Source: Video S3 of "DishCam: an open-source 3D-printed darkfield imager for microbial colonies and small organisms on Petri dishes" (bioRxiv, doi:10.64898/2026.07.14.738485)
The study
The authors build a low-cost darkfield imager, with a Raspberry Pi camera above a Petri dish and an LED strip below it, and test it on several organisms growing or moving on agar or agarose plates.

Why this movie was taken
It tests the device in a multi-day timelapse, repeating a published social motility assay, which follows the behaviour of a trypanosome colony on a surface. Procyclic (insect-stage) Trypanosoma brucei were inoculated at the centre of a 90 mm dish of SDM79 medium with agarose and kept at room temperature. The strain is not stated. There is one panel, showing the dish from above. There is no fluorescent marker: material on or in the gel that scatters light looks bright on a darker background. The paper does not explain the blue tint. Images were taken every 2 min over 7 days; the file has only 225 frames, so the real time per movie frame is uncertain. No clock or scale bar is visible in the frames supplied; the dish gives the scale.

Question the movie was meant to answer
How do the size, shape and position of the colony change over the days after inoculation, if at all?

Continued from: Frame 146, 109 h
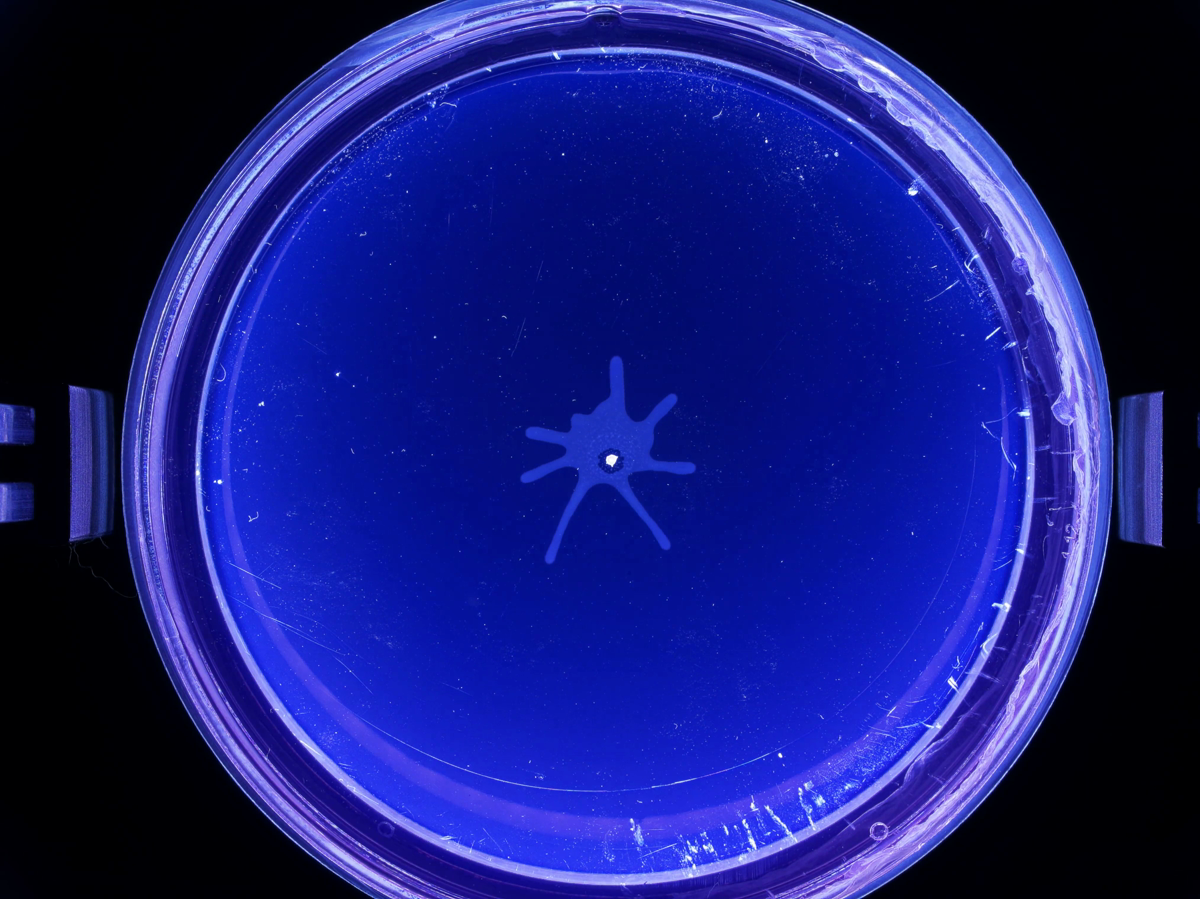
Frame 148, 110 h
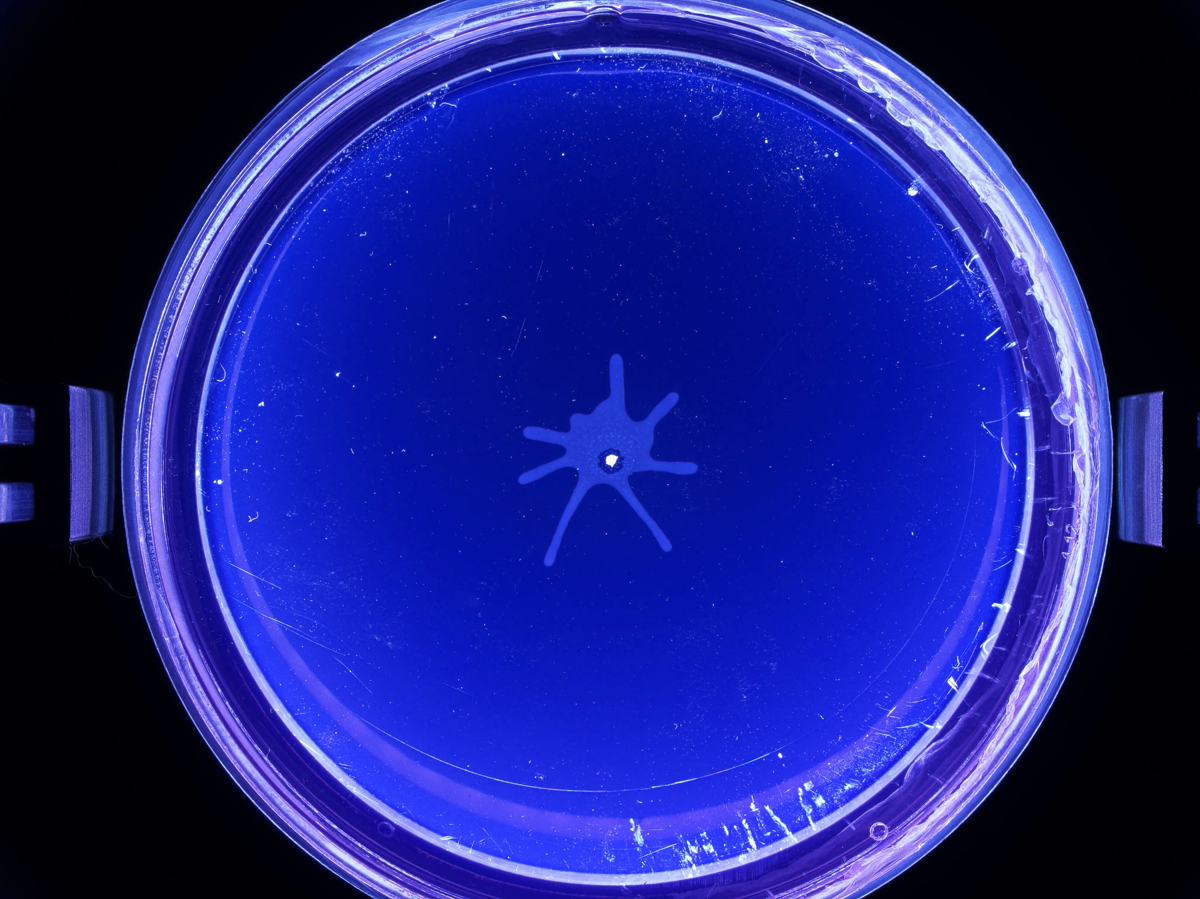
The trypanosome colony keeps its seven-armed star, and its tips creep outward at about the established pace. Most tips gain roughly 0.1-0.2 mm over this hour or so, close to the measurement limit, while the shoulder stub and the margins between arms stay put. Such a short interval cannot show whether any arm is speeding up or slowing.

The ends of the two longest arms remain rounded and at least as wide as the shafts behind them, and the arms stay joined to the body. A tip outrunning its supply would be expected to taper or pinch off, so cells and fluid are probably still arriving from behind or being added within the arm. Motile cells gathering at the tip, as seen in other social motility assays, could give this shape, but so could surface tension rounding the end of a fluid finger. The brightening across the dish is lighting, not denser cells.

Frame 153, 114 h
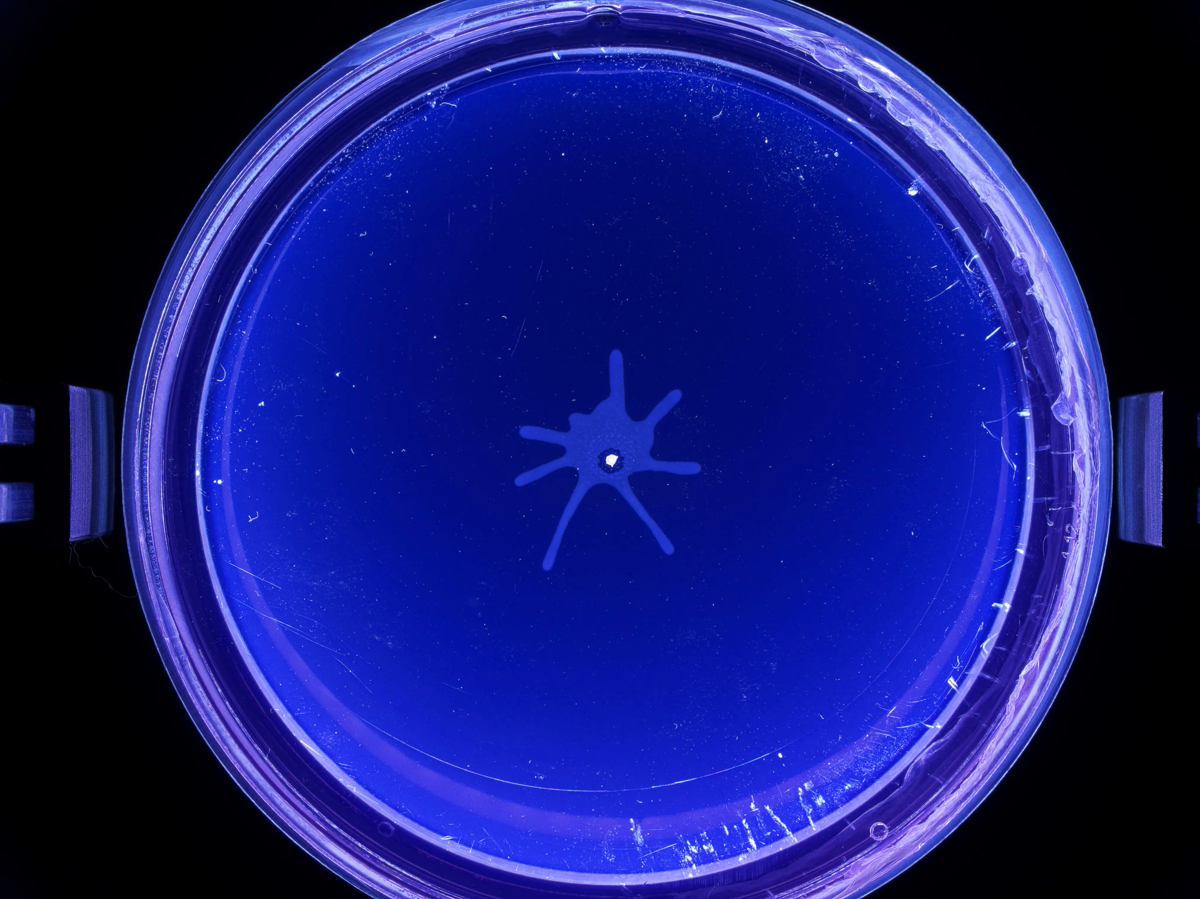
The trypanosome colony keeps extending all seven arms at the same steady pace. Over about 4 h most tips gain roughly 0.3–0.4 mm (near 0.1 mm per hour), while the arm sides, the shoulder stub and the margins between arms hardly move.

With arms about 1 mm wide, this adds only some 4% to the colony's area, which at this rate would take around three days to double. In other work, procyclic cells on agarose plates doubled in about 24 h (PMC2813273). Unless the film is becoming more crowded, most cells here are therefore probably dividing more slowly than that, as expected at room temperature or as local medium is used up. Crowding is also possible, since division could thicken the body while surface tension and acidified gel keep its edge fixed. Scattering cannot distinguish these, and the body's greater contrast comes with dish-wide dimming of the light.

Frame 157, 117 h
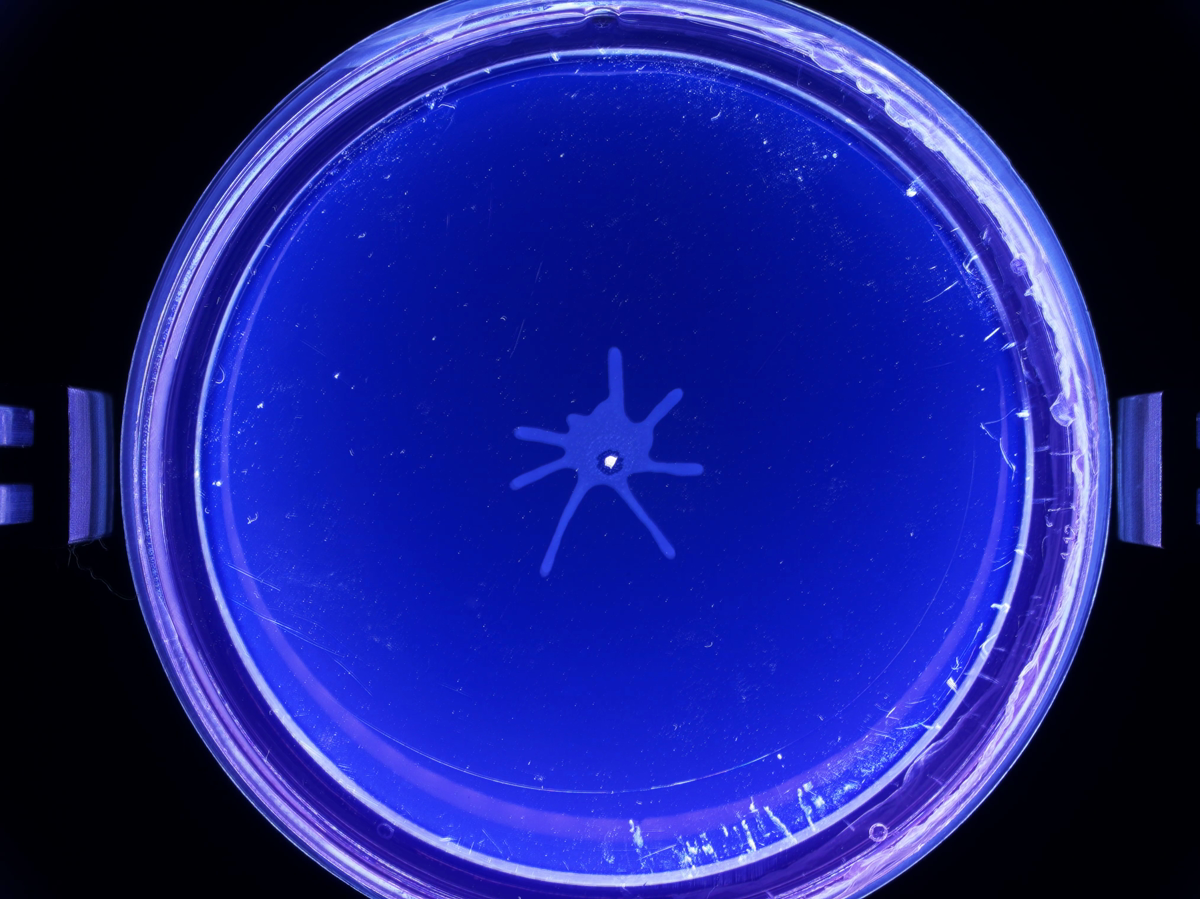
The trypanosome colony continues its tip-led spread, with seven unbranched arms. Over about 3 h all the tips gain roughly 0.3–0.45 mm, a touch above the established pace, and the longest arm, on the lower left, gains no more than the others. Its length is clearly not holding it back, which again argues against resupply from the body setting its pace.

The two leading tips are now about 12 mm apart, against about 7 mm at 65 h, yet neither splits and no arm enters the gap. If acid around the arms were all that kept new ones out, fresher gel should open up between the diverging tips. Probably, outward-steering cells stay concentrated at the existing tips, while surface tension holds the arm sides straight. In other work, cells along the sides of a projection moved freely out and back, yet the projection advanced only at its leading edge (PMC2813273). Fluid fingering alone could also leave the sides pinned. The dish-wide brightening is lighting, not denser cells.

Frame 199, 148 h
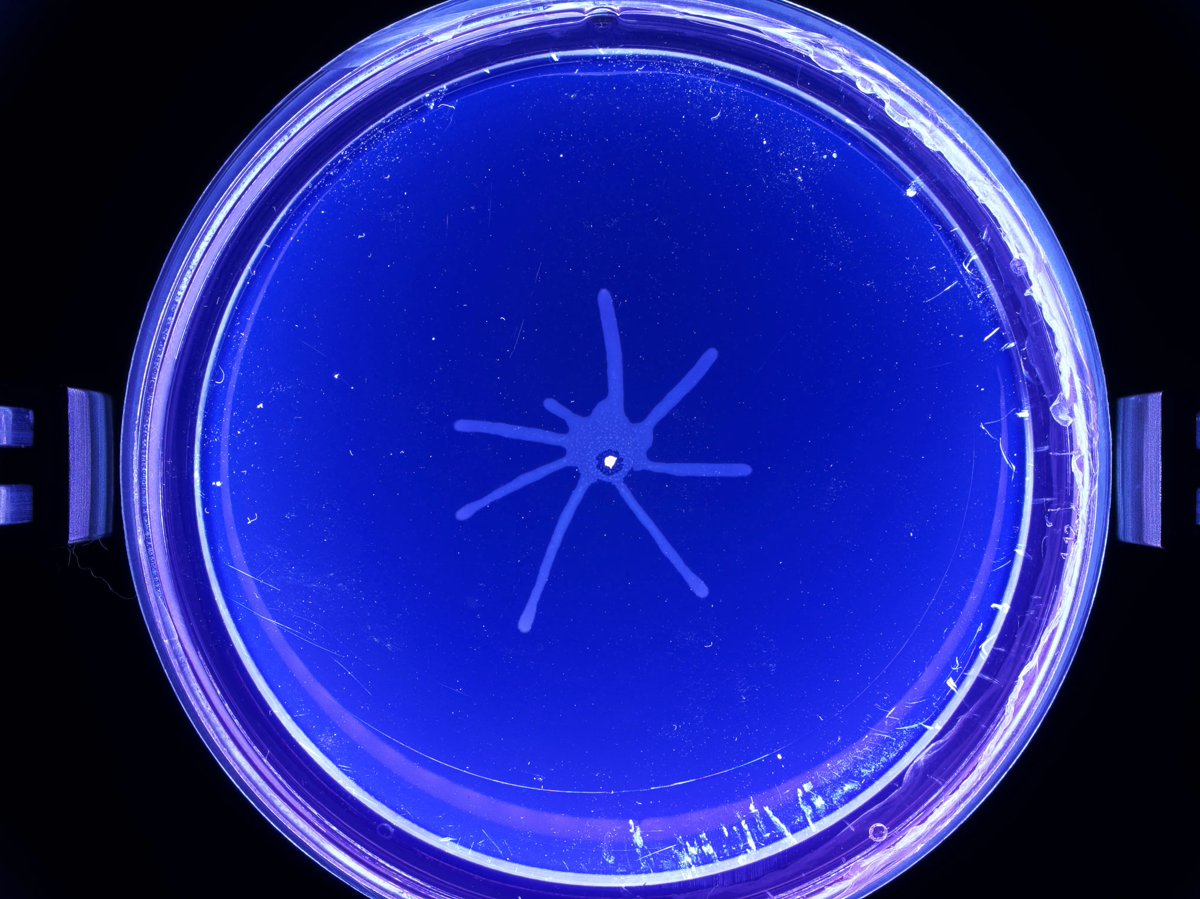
The trypanosome colony is now spreading faster at its tips, and an eighth arm has joined, while part of its old body draws back. Over about 31 h the seven established tips gain roughly 4.4–5.7 mm each, or 0.14–0.18 mm per hour against 0.1 before. They speed up together despite different lengths, with a shared burst at about 138–143 h, which supports a plate-wide influence, perhaps warming or easier wetting. A gap in the image timing could mimic the burst, though not the faster pace on either side of it.

The shoulder stub quickens from about 120 h and gains around 2.5 mm. As the upper and left-flank tips separate from about 12 to 18 mm, less acidic gel probably becomes accessible between them, and the new arm points into that gap. The similarly wide gap between the two leading arms stays empty, so an existing protrusion, where cells or fluid can concentrate, probably matters too.

Beside the lower arms, the body's margins turn ragged and retreat by about 0.4–0.5 mm, while grains spread through the body. The old film is probably drying, or losing cells and fluid to the arms. The longest arm's tip has swollen and scatters more strongly than its shaft, as gathered cells would; a thicker drop of fluid could look similar.

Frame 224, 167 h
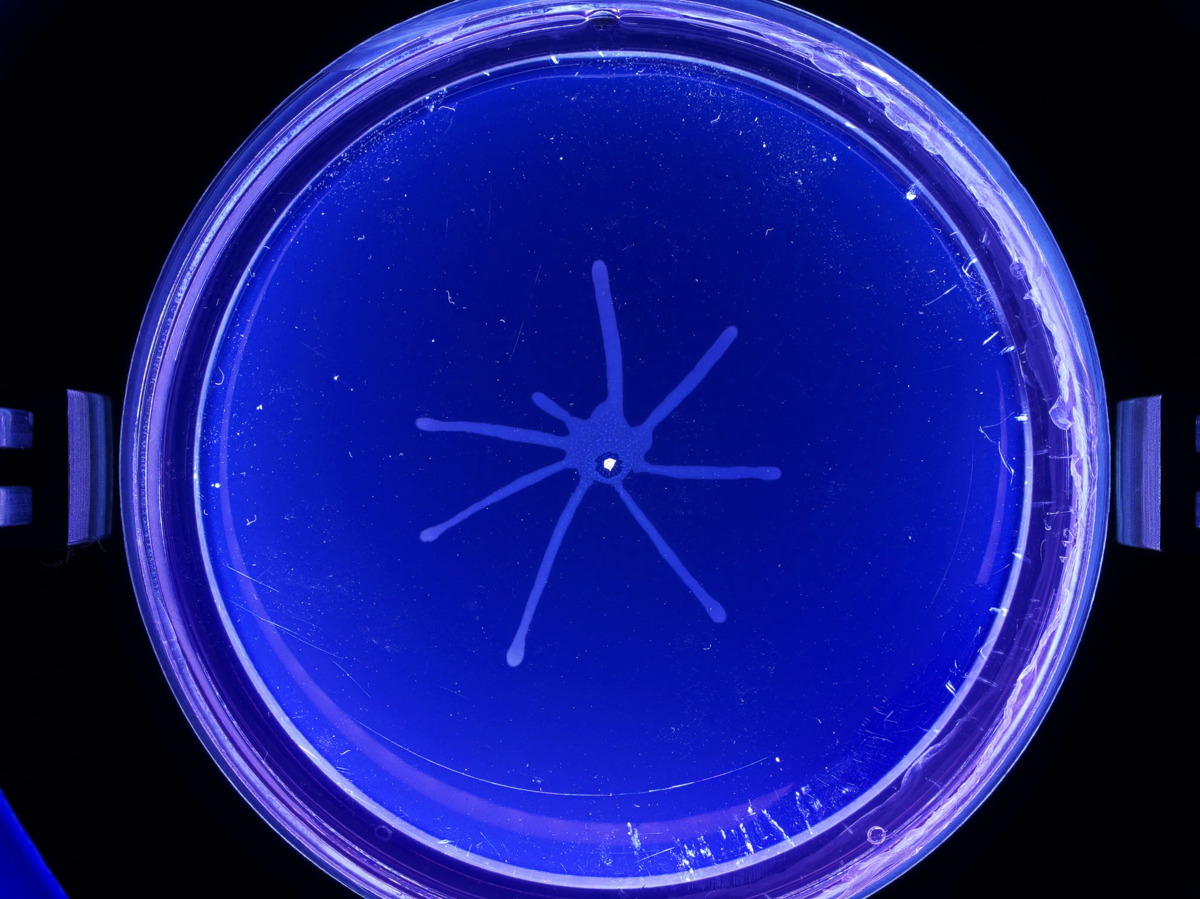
The trypanosome colony keeps spreading through all eight arms, with modest differences in pace. Over 19 h the two left-flank tips gain about 3.5–3.6 mm, the other five established arms about 2.7–3.0 mm, and the eighth arm only about 1.2 mm. The established arms hold close to their earlier pace, so a plate-wide influence still fits; local wetting, light, warmth or cell supply could add the smaller differences.

The eighth arm, slightly slower than before, still points into gel close to its left-flank neighbour. Acid or depleted nutrients there could hold it back, though limited cell or fluid supply could too. Several leading tips are bulbous, wider than their shafts and scattering more strongly. In other work, such bulbs were accumulations of densely packed cells at the leading edge, and cells unable to swim directionally kept dividing but sent out no projections (PMC2813273). That makes fluid fingering alone less likely here, though a thicker drop of fluid could also shape a bulb.

Over the week, the colony has gone from a 4–5 mm disc to an eight-armed star about 38 mm across, with its body still over the inoculation site. Its form matches social motility, but pH-guided migration remains unproven here.

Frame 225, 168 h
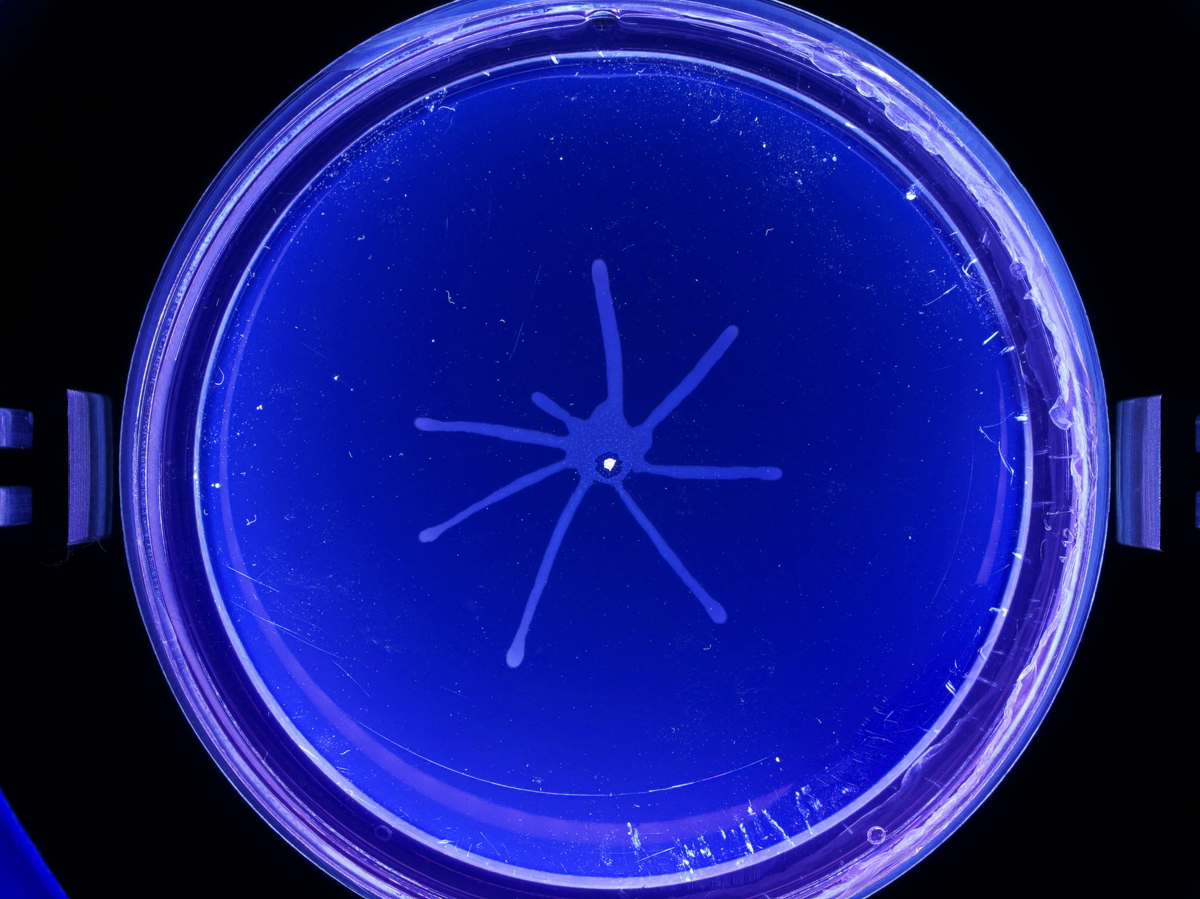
The trypanosome colony ends the movie as the same eight-armed star, with its tips probably still creeping outward. All eight tips gain about 0.1 mm over this hour, at the limit of measurement but roughly as their recent pace predicts, and no arm branches, merges or retreats. The population has therefore not clearly stalled after a week, so its tips are probably still supplied with cells and fluid.

The old body is densely mottled, and its ragged lower margins stay drawn back, whereas the outer arms look smoother. The mottling is not new: it has built up gradually since about 90 h, starting around the inoculation site. Cells there may have clumped or died as nutrients ran down and acid built up, leaving the younger arms as the more active film; uneven drying of the oldest film could explain both the grains and the retreat. Scattering shows neither viability nor pH, so the movie establishes sustained, tip-led spread from a fixed centre, but not what guides it.

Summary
Procyclic *T. brucei* divide, swim by flagellar beating and share a thin surface film. In other social motility assays, acid from glucose metabolism and cAMP-linked pH sensing steer groups outward and apart (PMC8807625). Here, the inoculum fills into a nearly even 4–5 mm disc, which starts to spread at about 11 h and reaches about 5.5 mm by 31 h. A lobe at its margin becomes an arm by about 43 h, and a second follows by 53 h. Five more points sharpen by 57–65 h and lengthen into a seven-armed star. All arms slow together at about 77–83 h, recover to about 0.1 mm per hour by 100 h, then speed up after about 117 h to average 0.14–0.18 mm per hour. From about 120 h an eighth arm grows out of a long-standing stub, while the body turns mottled and its lower margins draw back. The star ends about 38 mm across, with its tips probably still creeping. Growth therefore shifts from the whole edge to the arm tips. Division and pH sensing probably contribute, but neither is visible. Fluid fingering could produce similar arms, although in other work cells without directional swimming made none (PMC2813273).

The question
The movie answers this clearly for size, shape and position. The colony grows from a 4–5 mm disc (0 h) to a star about 38 mm across (168 h). Its shape changes from round to two-armed by 53 h, seven-pointed by 57–65 h, seven-armed by 90 h and eight-armed by 148 h. Its position does not shift: the body stays over the inoculation site, and the centre of the covered area moves by less than 1 mm, while the arms carry the population outward. Sizes take the outer rim as 90 mm, so lengths on the gel, which lies farther from the camera, could be about a tenth larger. The timings are approximate because the real time per frame is uncertain. The movie only partly answers why: the form matches social motility, but one dish without resolved cells or a pH readout cannot show what guides it.

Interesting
1. All arms, long and short, change speed together: they slow at about 77–83 h, recover, and quicken after 117 h. A plate-wide condition such as temperature or wetting may set their pace, rather than supply from the body. Confidence: moderate for the shared changes, low for the cause, since uneven image timing could mimic some of them, especially a burst at about 140 h. Test: log timestamps, temperature and humidity, and step the temperature.

2. While the tips advance and several swell, the old body becomes mottled from about 90 h, and its lower margins turn ragged and retreat by about 0.4–0.5 mm after 117 h. The centre may be drying, ageing or losing cells and fluid to the arms. Confidence: high for the retreat and mottling, low for cause. Test: image both regions with viability, division and pH reporters at controlled humidity.

3. The eighth arm stays a stub for days and quickens only as its neighbours' tips diverge, yet an equally wide gap between the first two arms stays empty. A new arm may need both open gel and an existing protrusion. Confidence: moderate for the association, low for cause. Test: map pH in the gaps of replicate colonies, including PDEB1-deficient cells, which do not respond to pH.

